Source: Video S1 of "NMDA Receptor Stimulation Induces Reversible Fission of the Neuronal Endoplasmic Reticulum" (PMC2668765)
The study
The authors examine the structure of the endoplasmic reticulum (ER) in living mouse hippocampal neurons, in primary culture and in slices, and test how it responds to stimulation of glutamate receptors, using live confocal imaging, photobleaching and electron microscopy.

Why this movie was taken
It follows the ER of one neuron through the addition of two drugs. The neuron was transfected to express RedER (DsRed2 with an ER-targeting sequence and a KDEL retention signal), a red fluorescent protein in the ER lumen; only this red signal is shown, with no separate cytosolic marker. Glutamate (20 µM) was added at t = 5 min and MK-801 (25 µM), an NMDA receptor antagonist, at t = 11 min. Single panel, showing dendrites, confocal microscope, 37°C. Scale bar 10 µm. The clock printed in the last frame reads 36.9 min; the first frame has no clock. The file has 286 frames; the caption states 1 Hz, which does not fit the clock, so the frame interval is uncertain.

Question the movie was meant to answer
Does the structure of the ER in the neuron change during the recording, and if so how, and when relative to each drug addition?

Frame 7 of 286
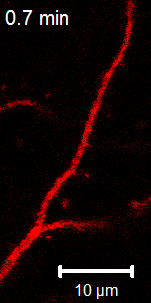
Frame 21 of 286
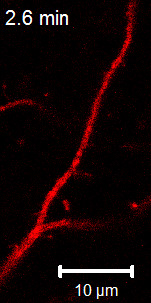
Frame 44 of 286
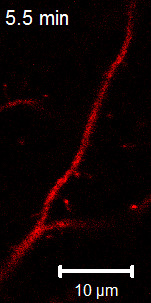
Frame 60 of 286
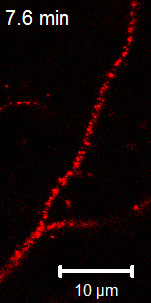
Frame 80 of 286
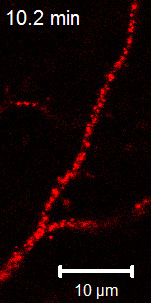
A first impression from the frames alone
After a delay, ER beads almost everywhere at once. Seen in frames: RedER is still a smooth cord at 6.2 min (frame 49), over a minute after glutamate was due, and is fully beaded by 7.3 min (frame 58). The earlier frame-by-frame notes put most of the shaft's change within about 8 s at 6.4 to 6.6 min, with no visible front and with the neighbouring process starting at about the same time. Established: receptors open in milliseconds, so the delay is not receptor gating. Inference: a dendrite-wide variable, such as calcium or swelling, may cross a threshold and trigger an all-or-none change in ER shape. Slow drug mixing could also set the delay.

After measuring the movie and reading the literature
Nerve-cell ER breaks into beads within seconds
In one recorded nerve-cell branch, about a minute and a half after the stated time of glutamate addition, the smooth internal membrane network turned into a row of beads along nearly its whole visible length within a few 8-second frames, as the paper already says usually happens.

What cannot be tested comes first. This is one field of one recording, at one dose, with no calcium signal, no cytosolic marker and no marker of drug arrival. The other two movies do not contain an onset. The proposed cause, a dendrite-wide variable crossing a threshold, is therefore neither supported nor excluded.

The observation itself is sound. The endoplasmic reticulum stayed a smooth cord through 6.3 min, began to bead in the 6.4 min frame and was strongly beaded at 6.6-6.7 min. The half-time was about 6.55 min, 1.5 min after the nominal addition of glutamate, with a time constant near 4 s. Of 12 windows along about 33 um of shaft, 12 began to change within frames 51-53, and 11 passed half of their final contrast in those same frames; the last did so at frame 55. The detection rule gave 1 false alarm in 432 pre-drug tests. The parent segment below the fork and one separate process changed with the shaft.

Several measurements qualify 'at once'. One short stretch matured late. Beads near the top moved to their lasting places over a few frames. In frame 51 the lower part looks ahead of the upper part, weakly, and scan order could do that. One timing method was too noisy to use, and the out-of-focus side branch could not be timed. Mean signal also fell about 20% in the frame of the break while pixel saturation rose; I did not resolve why. Artificial fronts slower than about 2 um/s would have been detected, but those of 8 um/s or faster would not, so a fast wave remains possible.

I tried to date the drug's arrival from a brightening about 50 s before the break and withdraw that: similar rises occur elsewhere in the movie, and none marks the second drug addition. The delay may be mixing, cellular build-up or both.

The paper already reports fragmentation within 1 to 10 min, mostly more or less simultaneous across the neuron, with a distal-to-proximal wave in some cells. It shows that MK-801 blocks glutamate-induced and ionomycin-induced fission, which makes bulk calcium alone an unlikely trigger. The figures I viewed hold no onset time course. A lag of a minute or more is also known for another NMDA-induced ER rearrangement. Only the numbers for this one dendrite are added.

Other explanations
(a) Cell-wide variable crossing a threshold. For: smooth through f50, half of final contrast in 11 of 12 windows by f53. Against: slower completion in one window; a steep concentration rise gives the same step; MK-801 blocked ionomycin-induced fission (text a check, Fig. 8), so bulk calcium alone is not enough. About 0.2.
(b) Slow mixing sets most of the delay. For: bath addition with rounded times and no arrival marker. Against: nothing in the movie tests it; my earlier attempt to date arrival from a brightening failed its control. About 0.4; compatible with the main explanation.
(c) Swelling triggers it. Against: RedER profile did not widen beforehand and the paper says fission preceded dendrite shape changes; but no cytosolic marker here. About 0.1.
(d) A fast wave, above roughly 4-8 um/s. Not excluded. About 0.2. The paper's distal-to-proximal wave (Fig. S1) occurs in some cells; a slow one is not seen here.
(e) Artefact. Focus does drift, but beads stay in fixed places for over 100 frames and appear in two processes and the parent segment together; no duplicated frames. Under 0.03.

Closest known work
Nearest: PMC2668765 (opened; the source). Same event, delay and near-simultaneity, already stated in words. Left as new: only the numbers for this one dendrite (half-time, 12-window spread, front-speed limit).
PMC6062868 (opened, passages): NMDA or high K+ makes ER stacks in hippocampal neurons that typically need a minute or more to be detectable, against 30 s for chromatin clustering. Similar lag; differs in being stacks seen by EM in fixed tissue, not live dendritic beads.
PMC6876568 (opened, passages): reticulon-driven ER fission with abrupt tube breakage in vitro; possible machinery, no glutamate trigger. Its reference list names studies of ER fission in spreading depolarization and of calcium-induced ER restructuring, which I did not open.
PMC2248189 (opened, passages): resting neurons, no ER fragmentation.
PMC4237958 (not opened; abstract only): NMDA receptors regulate spine ER over 10 min.

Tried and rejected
Slow travelling front: no significant slope, while synthetic fronts of 0.5-2 um/s were detected. Lower-part-first start in f51: weak and confounded with raster order. Swelling first: RedER width did not increase. Brightening at f45-50 as a marker of drug arrival, giving a 50-s lag: rejected, because similar rises occur elsewhere and none marks the MK-801 addition. Timing by pattern correlation: too noisy. Duplicate frames: none. Other movies contain no onset.

